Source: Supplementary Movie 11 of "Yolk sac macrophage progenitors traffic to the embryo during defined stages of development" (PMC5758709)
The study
The authors use genetic fate mapping and intravital microscopy in mouse embryos to study macrophage progenitors of the yolk sac, the first site of blood formation, and to ask whether, how and when they reach the embryo.

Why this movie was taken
It belongs to a set that images CSF1R-lineage cells at different embryonic ages, for comparison with cells labelled by another marker. It shows the living yolk sac of a Csf1r-Cre:Rosa26-eYFP embryo at E9.5, with no drug treatment. Cre is constitutive, so YFP (green) marks cells that express or have expressed Csf1r and their descendants; these can include blood cells other than macrophages. There is no separate vessel marker, and yolk sac tissue is autofluorescent. Single panel, intravital epifluorescence; embryos of this age were mostly imaged separated from the mother, in PBS at 37 °C. The printed clock runs from 0 to 67 s. Scale bar 100 µm.

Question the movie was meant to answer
Where are the labelled cells in the yolk sac at this age, and do any of them move, and if so how and how fast?

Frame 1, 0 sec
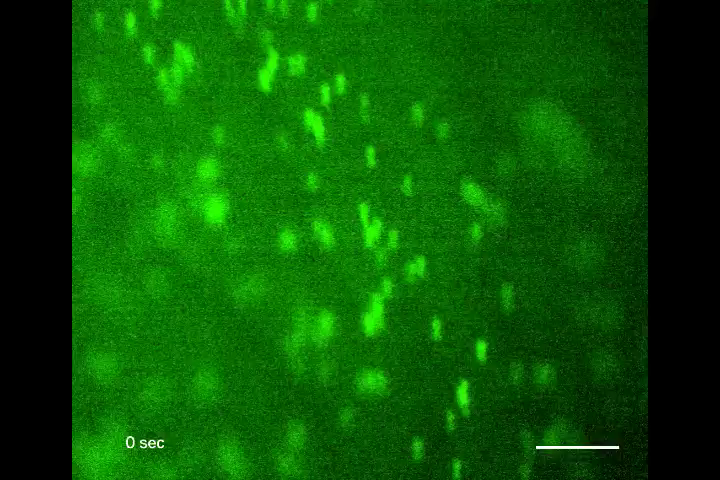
The yolk sac wall at E9.5 is a thin curved sheet of endoderm and mesoderm enclosing a vascular plexus, already perfused by the beating embryonic heart. From other work, its haemogenic endothelium produces erythro-myeloid progenitors, and macrophages arise here before the liver takes over blood formation. Csf1r is the receptor for CSF1 and IL-34, which support macrophage survival and growth. Because Cre leaves a permanent mark, YFP reports Csf1r history, so these cells may be macrophages, their progenitors or other blood progeny. The movie asks which cells stay in the tissue and which travel; over about a minute, blood-borne transport should be obvious, whereas crawling would barely register.

At this moment labelled cells are already numerous and scattered through the wall, mostly singly, with some touching in pairs or small clusters. The sharpest are roughly 10–15 µm wide and 20–30 µm long, and the diffuse ones probably lie above or below focus in the curved wall. Many share one long axis, which could reflect alignment along vessels, but tissue motion during exposure would smear them similarly. Without a vessel marker, I cannot yet say which cells are inside vessels, and one frame shows no movement.

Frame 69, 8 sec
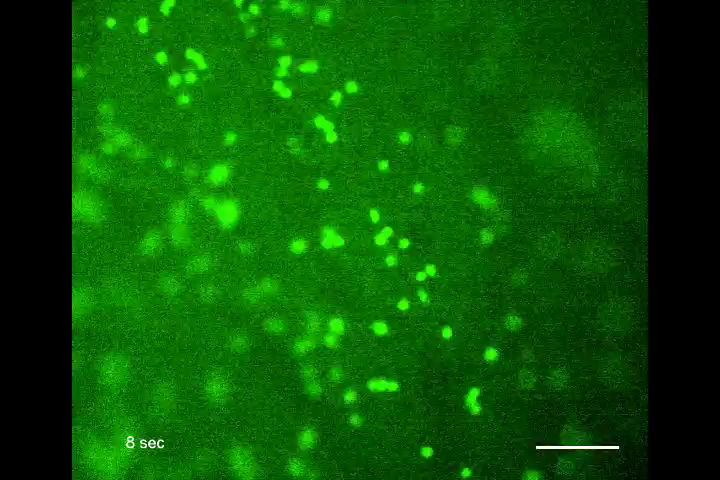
Two behaviours are now separating the labelled cells: most stay in place while a few travel, probably in blood. The stationary majority, including the short row and the bent cluster, keep their arrangement and share the same shift of roughly 15 µm, so the yolk sac wall moved beneath them. Now sharp, these cells are mostly compact and round, about 12–16 µm across. The shared elongation I described at 0 s was therefore mainly motion smear, and vessel alignment loses its support.

Among them, other YFP cells appear and are usually gone from the same spot half a second later. Several turn up along one narrow route past the bent cluster toward the row. One, seen three times in a row just before and after 5 s, runs at roughly 100–120 µm/s, far beyond crawling and consistent with heart-driven flow. Not all pass through: near 7 s one stops against a touching pair and makes it a clump of three, still together at 8 s. The still cells could therefore be tissue macrophages, or progenitors held against vessel walls; eight seconds cannot exclude slow migration.

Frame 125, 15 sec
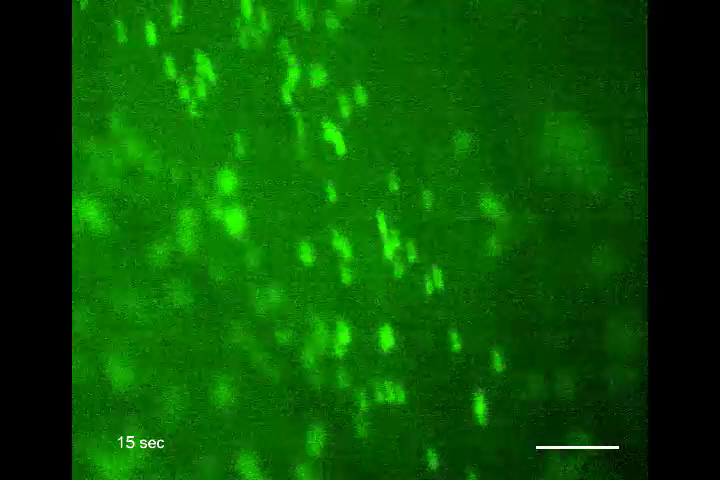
Transport of labelled cells continues, and some cells now switch between holding on and moving, which blurs the line between resident and circulating. Next to the closely spaced pair, one YFP cell that had barely moved creeps at a few µm/s, speeds up to about 15 µm/s by 11 s, and has left by 12 s. Fast traffic keeps to the route past the bent cluster: one cell, seen at five successive moments around 9–10 s, runs from beside that cluster toward the row at about 130–160 µm/s before slowing.

The clump of three that formed near 7 s also comes apart. The late-comer works its way around the other two, separates at 14 s and lies about 25 µm away by 15 s, after being held for roughly 7 s. Such slow parting, at 5–10 µm/s, is too fast for crawling, so it was probably loosened or rolled by flow; weak contact with endothelium would explain it. Just above the row, the reverse happens: another cell joins a settled one at 12 s and stays.

Most cells keep their arrangement as the wall shifts about 15 µm; their shared elongation at 15 s is motion smear. Some cells I counted as stationary may be only paused.

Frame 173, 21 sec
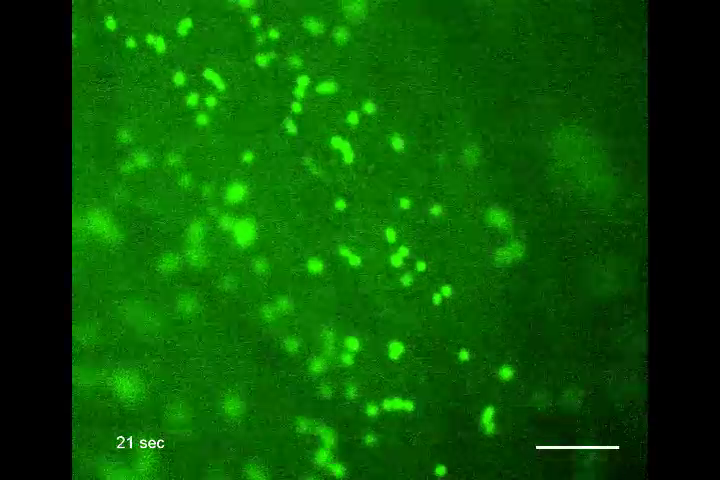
Blood flow keeps carrying a minority of labelled cells through a yolk sac wall in which most YFP cells hold their places. The row, the bent cluster and the single round cells keep their arrangement while the wall shifts about 15 µm, and they are compact again by 16 s.

The cell released from the clump of three can be followed as it joins the traffic. It draws away from the remaining pair at about 10 µm/s around 16 s, quickens to roughly 40 µm/s by 17 s, and is then lost among passing cells. Such a gradual start fits a cell peeling from a weak hold and being drawn into faster blood. Other visitors cross the same spot at 18 s and are gone before 19 s.

Traffic also comes in bunches: visitors crowd the settled cells just above the row near 18 s, and two touching cells lie beside the row at 19 s and vanish within half a second. Some cells may also be stopping. Beside a blurred cell at the darker edge, more signal passes at 19 s and the neighbouring body stays larger through 21 s, perhaps because a cell lodged there, though a focus change is possible. One cell inches toward the row's upstream end at under 1 µm/s; otherwise the stationary cells do not measurably move.

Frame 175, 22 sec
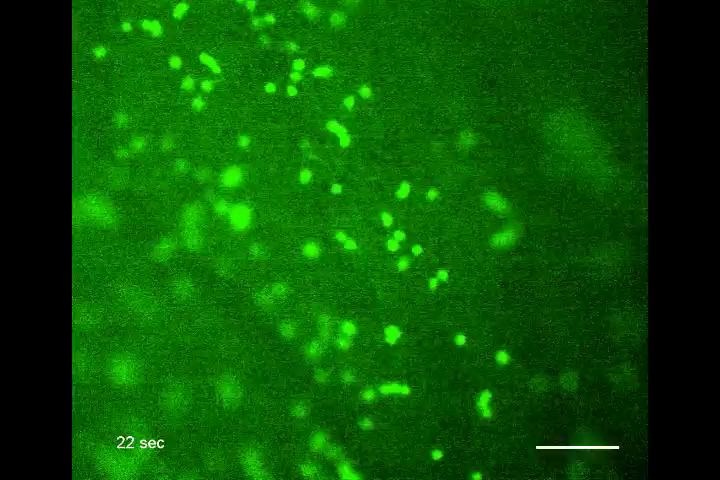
Labelled cells are being carried through several neighbouring channels of the plexus at once, all apparently in the same general direction, from the bent cluster's side toward the row. Against the settled cells, several YFP cells vanish from their places while others appear farther along in the very next view, just under half a second later: a round cell ahead of the bent cluster is replaced by one about 80 µm farther along, and one on the cluster's other side by added signal beside a stationary cell about 70 µm away. Two more pairings, each about 50 µm apart, lie elsewhere. If these are the same cells, they travel at roughly 110–180 µm/s, which fits heart-driven flow and excludes crawling. The travellers stay compact rather than streaked, so they may move in pulses, though a short exposure would also freeze them.

The row, the bent cluster and most single cells move together with the wall, by about 20 µm. The enlarged body at the darker edge has narrowed, weakening my suggestion that a cell lodged there.

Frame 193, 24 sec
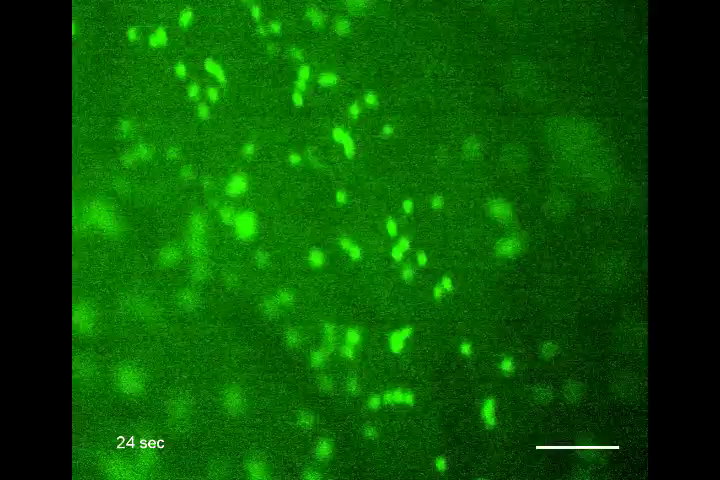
Labelled cells keep flowing through the plexus, at the same high speeds as before. Twice, about 0.9 s apart, extra YFP signal appears beside the same round stationary cell, then a cell appears 65–75 µm farther along, above the closely packed cells near the row, just under half a second later. If each pairing is one cell, it travels at roughly 150–170 µm/s, within the range I had just inferred. Repeated use of this path suggests a shared channel, but two passages cannot establish a heartbeat rhythm.

Two sightings just above the row show narrow, elongated cells while settled neighbours remain round. They were therefore probably smeared by their own travel, or squeezed by a narrow vessel; I can no longer call the travellers uniformly compact. At 24 s the settled body above the row, which took in a second cell at 12 s, has an extra lobe, likely another passing cell, since most visitors leave. The row and bent cluster keep their arrangement as the wall shifts about 13 µm, with no measurable crawling.

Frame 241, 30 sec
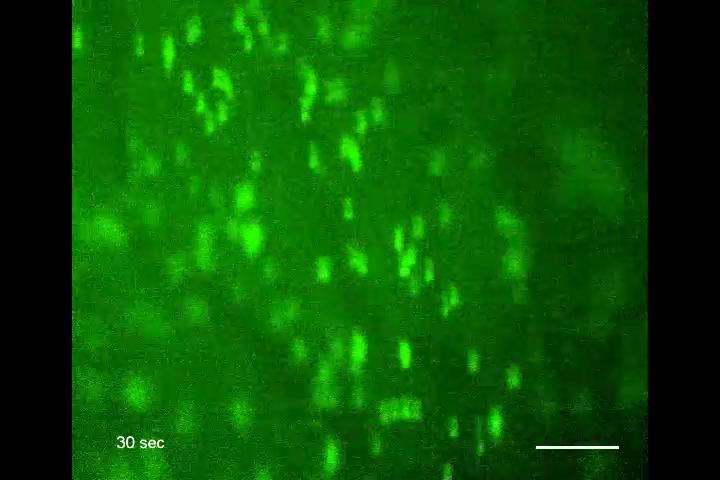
Held and travelling labelled cells now exchange places in the plexus, and the row itself gains a member. The cell that has been inching along at under 1 µm/s at the row's upstream end touches it by 25–27 s, so the file lengthens from about 40 to 50 µm and becomes continuous. That file is therefore assembled at least partly by arrival, probably by slow drift inside a narrow or sluggish channel.

Beyond the row's other end, a round YFP cell appears by 25 s and stays traceable to 30 s, advancing away from the row toward the crescent-shaped cell. It covers about 25 µm in 5 s, roughly 5 µm/s, with uneven steps, and has almost stopped by 28–29 s. That is too fast for crawling yet far below the main traffic, so it is probably held back by intermittent contact with endothelium or carried in a sluggish branch.

Brief visitors still pass elsewhere, and the extra lobe on the body above the row is gone by 25 s, supporting a passing cell. Most other cells keep their arrangement; their shared stretching at 30 s is wall-motion smear.

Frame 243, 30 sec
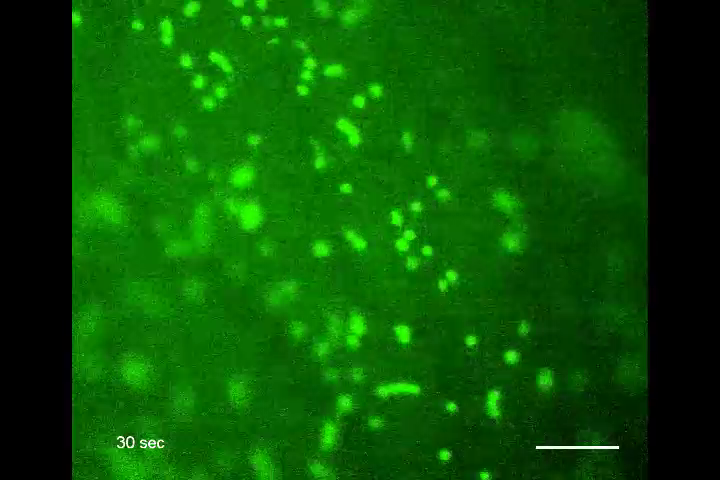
The yolk sac wall jerks by roughly 25 µm within a second, carrying the settled YFP cells together, while blood keeps moving others through it. The row, bent cluster and compact group keep their arrangement, so this is whole-tissue displacement, perhaps from the heartbeat or embryo movement, rather than migration.

Now sharp again, the compact group resolves into about six cells. Most single cells are round, about 14–16 µm across, with no visible long processes. That fits progenitors or immature macrophages, though epifluorescence could miss thin protrusions. The row remains a continuous file about 50 µm long and one cell wide, possibly cells lined up in a narrow channel.

After allowing for the shift, new bodies lie beside a settled cell near the compact group, beside the row and beyond the crescent-shaped cell, while a faint one near that cell is gone. These are probably circulating cells; with several candidates, I cannot pair them securely or give new speeds.

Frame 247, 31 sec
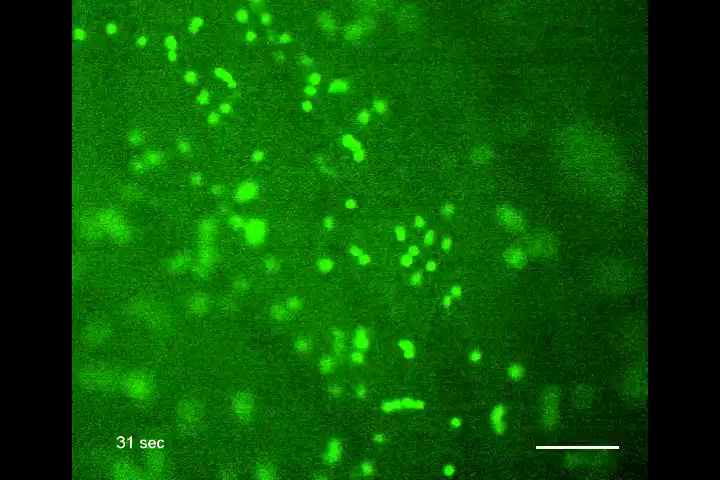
Blood flow keeps moving labelled cells past a settled population, and that population now looks more multicellular than I could tell before. The wall carries the settled cells about 20 µm together. The row resolves into about four touching bodies, roughly 13 µm each, and several apparently single elongated bodies, including the one just above the row, turn out to be pairs. Such files could be cells queued in narrow vessels or daughters that have stayed together; at least the row's newest member and the second cell above the row came from elsewhere.

After allowing for the wall's shift, two narrow YFP cells have arrived within the compact group, whose earlier members hold their places. Two cells on its side away from the row have gone. If these are the same cells, they moved toward the row by about 60 and 100 µm in just under half a second, roughly 130–230 µm/s, in line with or somewhat above earlier traffic. Near the row, one cell disappears and another appears about 60 µm away, though that pairing is equally uncertain. No settled cell measurably crawls.

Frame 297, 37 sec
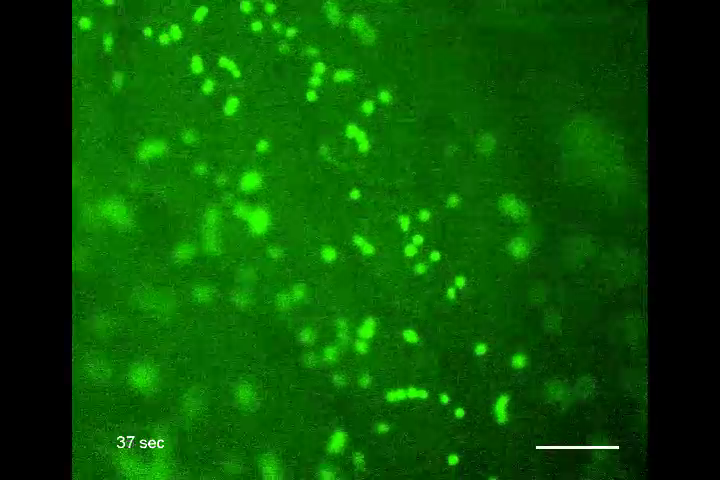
Settled and circulating cells now look less distinct, because a cell that had been held for over 20 s lets go and joins the flow. In the touching pair just above the row, the member nearer the row, which lodged there at about 12 s, begins to part between 35 and 36 s and has left its partner by 36 s. In the same moments a cell appears and comes to rest just beyond the row's end. If it is the same cell, it covered about 75 µm in some 2 s: a first step near 30 µm/s, a peak near 100, then about 40 and finally 10 µm/s by 37 s. Slow peeling, rapid carriage and braking suggest weak adhesion or a narrowing that yielded to flow, so touching cells need not be lasting daughter pairs.

Upstream, where cells lie in loose files, one leaves its neighbour and joins the next, about 30 µm away, within roughly 3 s, and another creeps up to take a place beside the first. These steps, near 10 µm/s, suggest stop-and-go transport inside vessels.

The compact group's two visitors leave almost at once, and its core and the row hold their arrangement.

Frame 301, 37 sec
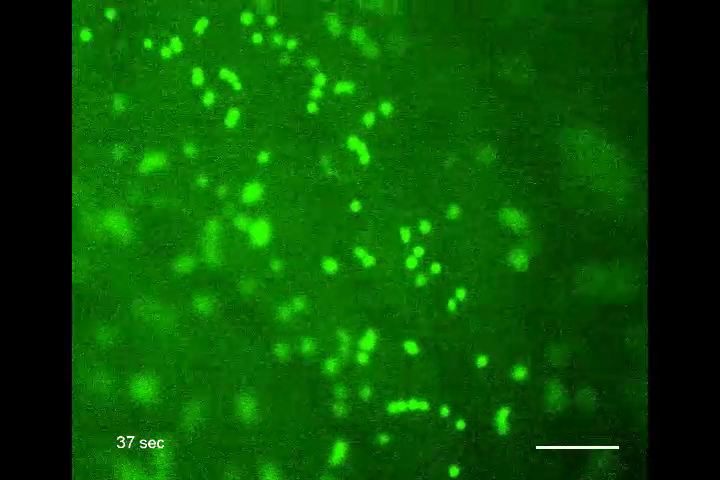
Flow carries labelled cells only through part of the plexus in this half-second, while nearly every sharply focused cell stays put. The row, compact group and bent cluster shift together by about 14 µm with the wall.

The changes are among the blurred cells upstream of the row. One faint cell vanishes from the loose group while another appears about 55 µm farther along, beneath the pair of blurred cells. Farther upstream, one disappears and another appears about 70 µm away, on the near side of that group. If each pairing is one cell, both travel toward the row at 100 µm/s or more, matching earlier traffic. Their soft, rounded outlines suggest a vessel slightly out of focus, so vessels at different depths may carry different flow.

The cell that arrived just beyond the row's end holds its place against its neighbours. It may have paused after being carried there, which fits stop-and-go transport, but the interval is too short to show firm adhesion.

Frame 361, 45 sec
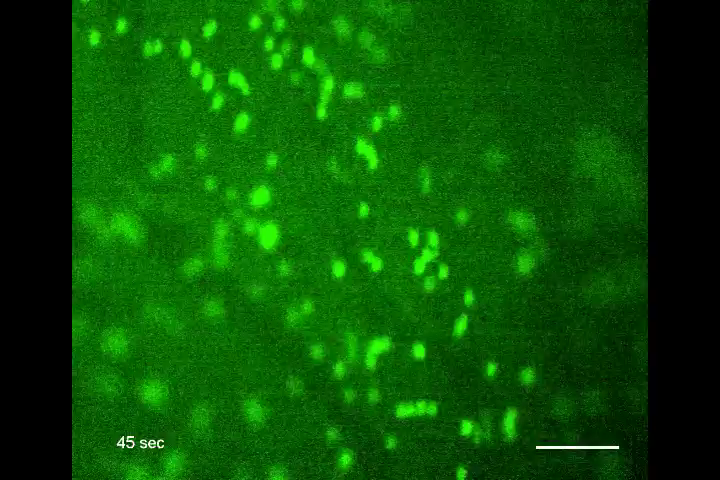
Labelled cells are catching up with held neighbours and queueing behind them, so contacts between YFP cells can form in seconds without division. The cell that arrived just beyond the row's end was only paused. Measured against the row, it moves on about 20 µm in 5 s, roughly 4 µm/s, while the next cell barely moves. They touch by 42 s and remain together at 45 s. The speed is too high for crawling and fits a cell dragged along the endothelium, or sluggish flow behind a partial obstruction.

Upstream, a cell leaves its close partner and settles ahead of it by about 42 s, completing a loose file of four.

Below the compact group, extra cells crowd a touching pair at 42 s. By 45 s the pair's gap has widened from about 20 to 35 µm, so one member was probably pushed along or replaced. The row and bent cluster hold their arrangement, without measurable crawling.

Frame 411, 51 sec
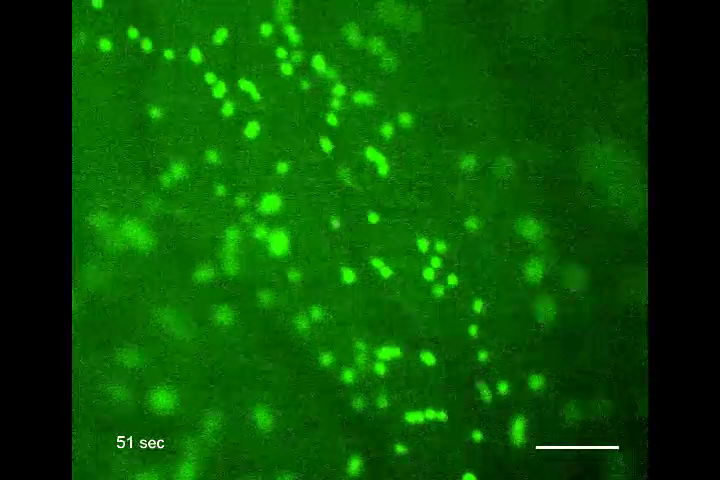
Labelled cells are being released one at a time from contacts with their neighbours, and one release can now be followed throughout. Next to the loose file of four, a touching pair starts to part by 47 s. One member then moves away, standing about 30 µm from its partner at 48 s and about 70 µm at 51 s. That is roughly 14 µm/s on average, slowing toward a stop, too fast for crawling and well below the fastest traffic, so it probably drifts or rolls in a sluggish branch. A second release happens beyond the row: the two cells that queued up there by 42 s are reduced to one by 46 s, so that contact lasted only a few seconds.

Below the compact group, the lower, elongated body of the widened pair was probably two cells. It becomes short and round by 49 s, just as a new cell appears about 30 µm beyond it, which then drifts only a few µm. A visitor had therefore probably lodged there, rather than replacing a member.

A cell beyond the row that had held since the start also begins to slide, by about 12 µm. Brief passages continue elsewhere, while the compact group and row keep their arrangement.

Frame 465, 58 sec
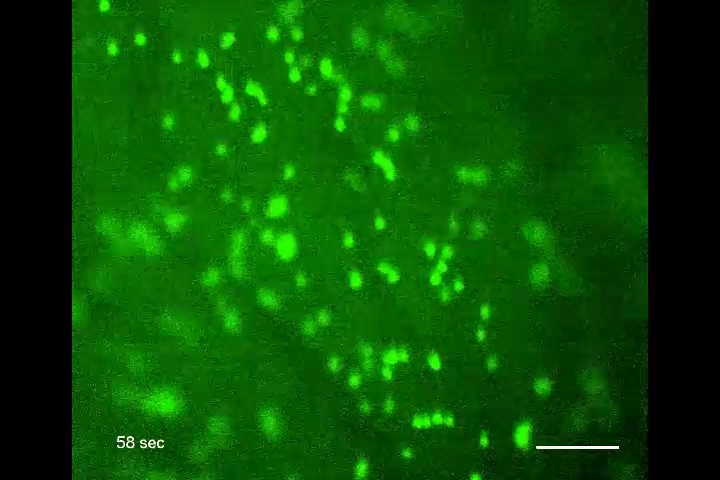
One labelled cell can be followed almost continuously as it lets go and drifts up to a settled neighbour, the clearest slow transport so far. This round YFP cell beyond the row had held its place from the start, moving less than 20 µm in 45 s. It now closes on an elongated settled cell, from about 55 µm to about 25 µm by 57 s, steadily at roughly 5 µm/s. At 58 s it is no longer separate and the elongated cell looks broader, so it has probably lodged against or over it, though it could have slipped past. A long hold followed by steady motion suggests that a weak attachment gave way to rolling or to flow in a sluggish branch; some of the settled majority are therefore only detained.

Faster blood traffic comes in a file: just before 54 s three spaced cells line the route past the bent cluster, and in the next view, under half a second later, similar cells lie about 60 µm farther along, then again farther. If these are the same cells, they moved at about 140 µm/s, although evenly spaced cells are easily mispaired. Brief visitors also pass the row's end, while the row and compact group stay put as the wall shifts about 10 µm.

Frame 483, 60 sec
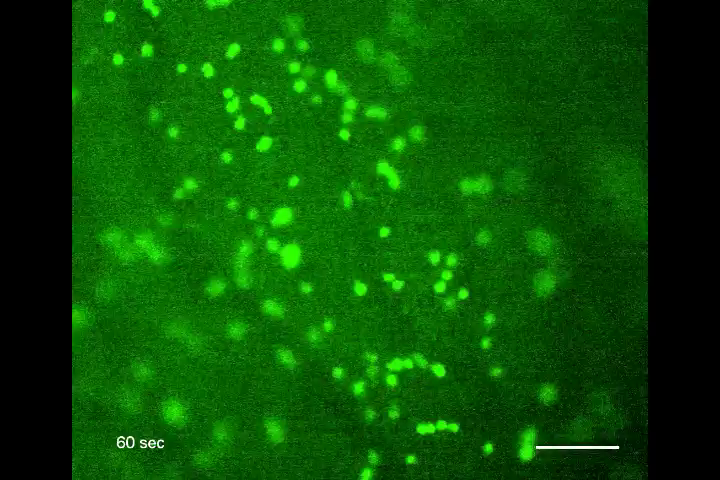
Blood flow carries one labelled cell along a route that can now be followed step by step, giving the firmest fast speed so far. The YFP cell appears beside the settled cells above the long file and passes the file's end. It then runs on alongside the bent cluster, covering about 150 µm in 1.3 s. After allowing for the wall's 13 µm shift, its pace stays near 90–130 µm/s, which strengthens the earlier fast pairings that rested on only two sightings. On the way it passes over the thin, dim body beside the bent cluster, so that body probably lies along the same vessel.

Another cell seems to switch speeds. It closes a gap of about 50 µm to a round settled neighbour over roughly a second and merges with its outline. A cell then appears about 55 µm farther on, and next a similar one joins the closely packed cells above the row. If these are one cell, it passed its neighbour and accelerated to about 110–125 µm/s, so slow and fast travellers may be the same cells in narrower and more open vessels. The row and compact group show no measurable crawling.

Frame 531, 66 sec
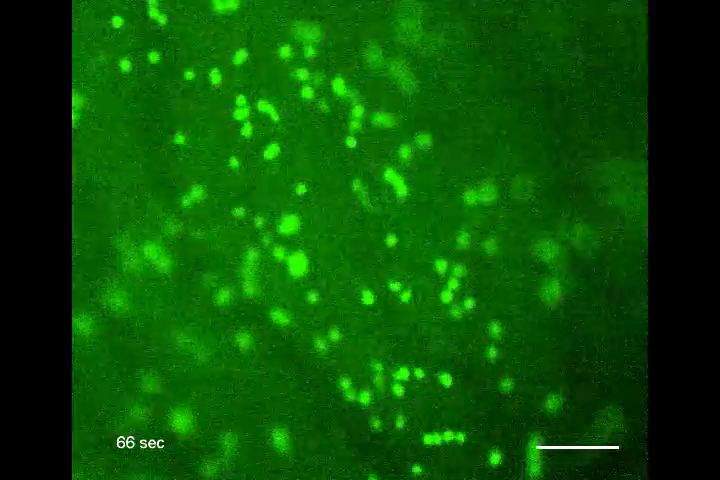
One labelled cell seems to run the whole course from free flow to arrest. The YFP cell that joined the closely packed cells above the row at 60 s has left by 61 s, and one appears about 80 µm farther along, beyond the row. A similar cell is nearer the row's end at 62 s, creeps toward a round settled cell at roughly 10–15 µm/s and touches it by 63–64 s. If this is one cell, it slowed from about 90 µm/s through 65 and 25, probably entering a narrower or partly blocked vessel and lodging on its neighbour. They stay in contact for 2–3 s; at 66 s only one rounder body is seen, so the two either overlap or one is already leaving.

Upstream, a visitor broadens a settled cell at 65 s, then lies between it and its neighbour at 66 s, so another contact forms without division.

The row and compact group shift about 12 µm with the wall. Apart from cells that let go or were overtaken, no settled cell measurably moves against its neighbours over this minute, which cannot exclude slow migration or show that these cells lie outside vessels.

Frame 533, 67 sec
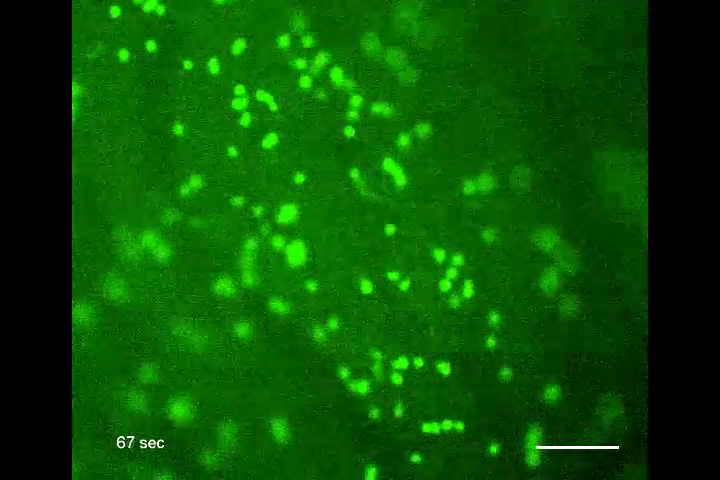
Heart-driven flow is still carrying labelled cells through several channels as the movie ends, while most YFP cells ride together on a wall that shifts about 13 µm. A cell upstream of the compact group vanishes as one group member becomes brighter and longer. If this is one cell, it travelled nearly 70 µm between two successive views, just under half a second, or about 150 µm/s, well within the earlier range. Similar changes in a blurred upstream pair and among cells at the darker edge suggest parallel traffic at other depths. Above the row, one cell closes by several µm on its neighbour, again forming contact without division.

The body beyond the row is down to the size of one cell again, so the visitor that touched its neighbour for 2–3 s has probably moved on rather than lodged for good.

Overall, most labelled cells hold position and a minority circulate, mostly at about 90–180 µm/s, with slower, halting travel between. Several cells have been caught for seconds to tens of seconds and then let go, so some held cells are only detained. Crawling remains undetected, and YFP alone cannot identify macrophages or show who left for the embryo.

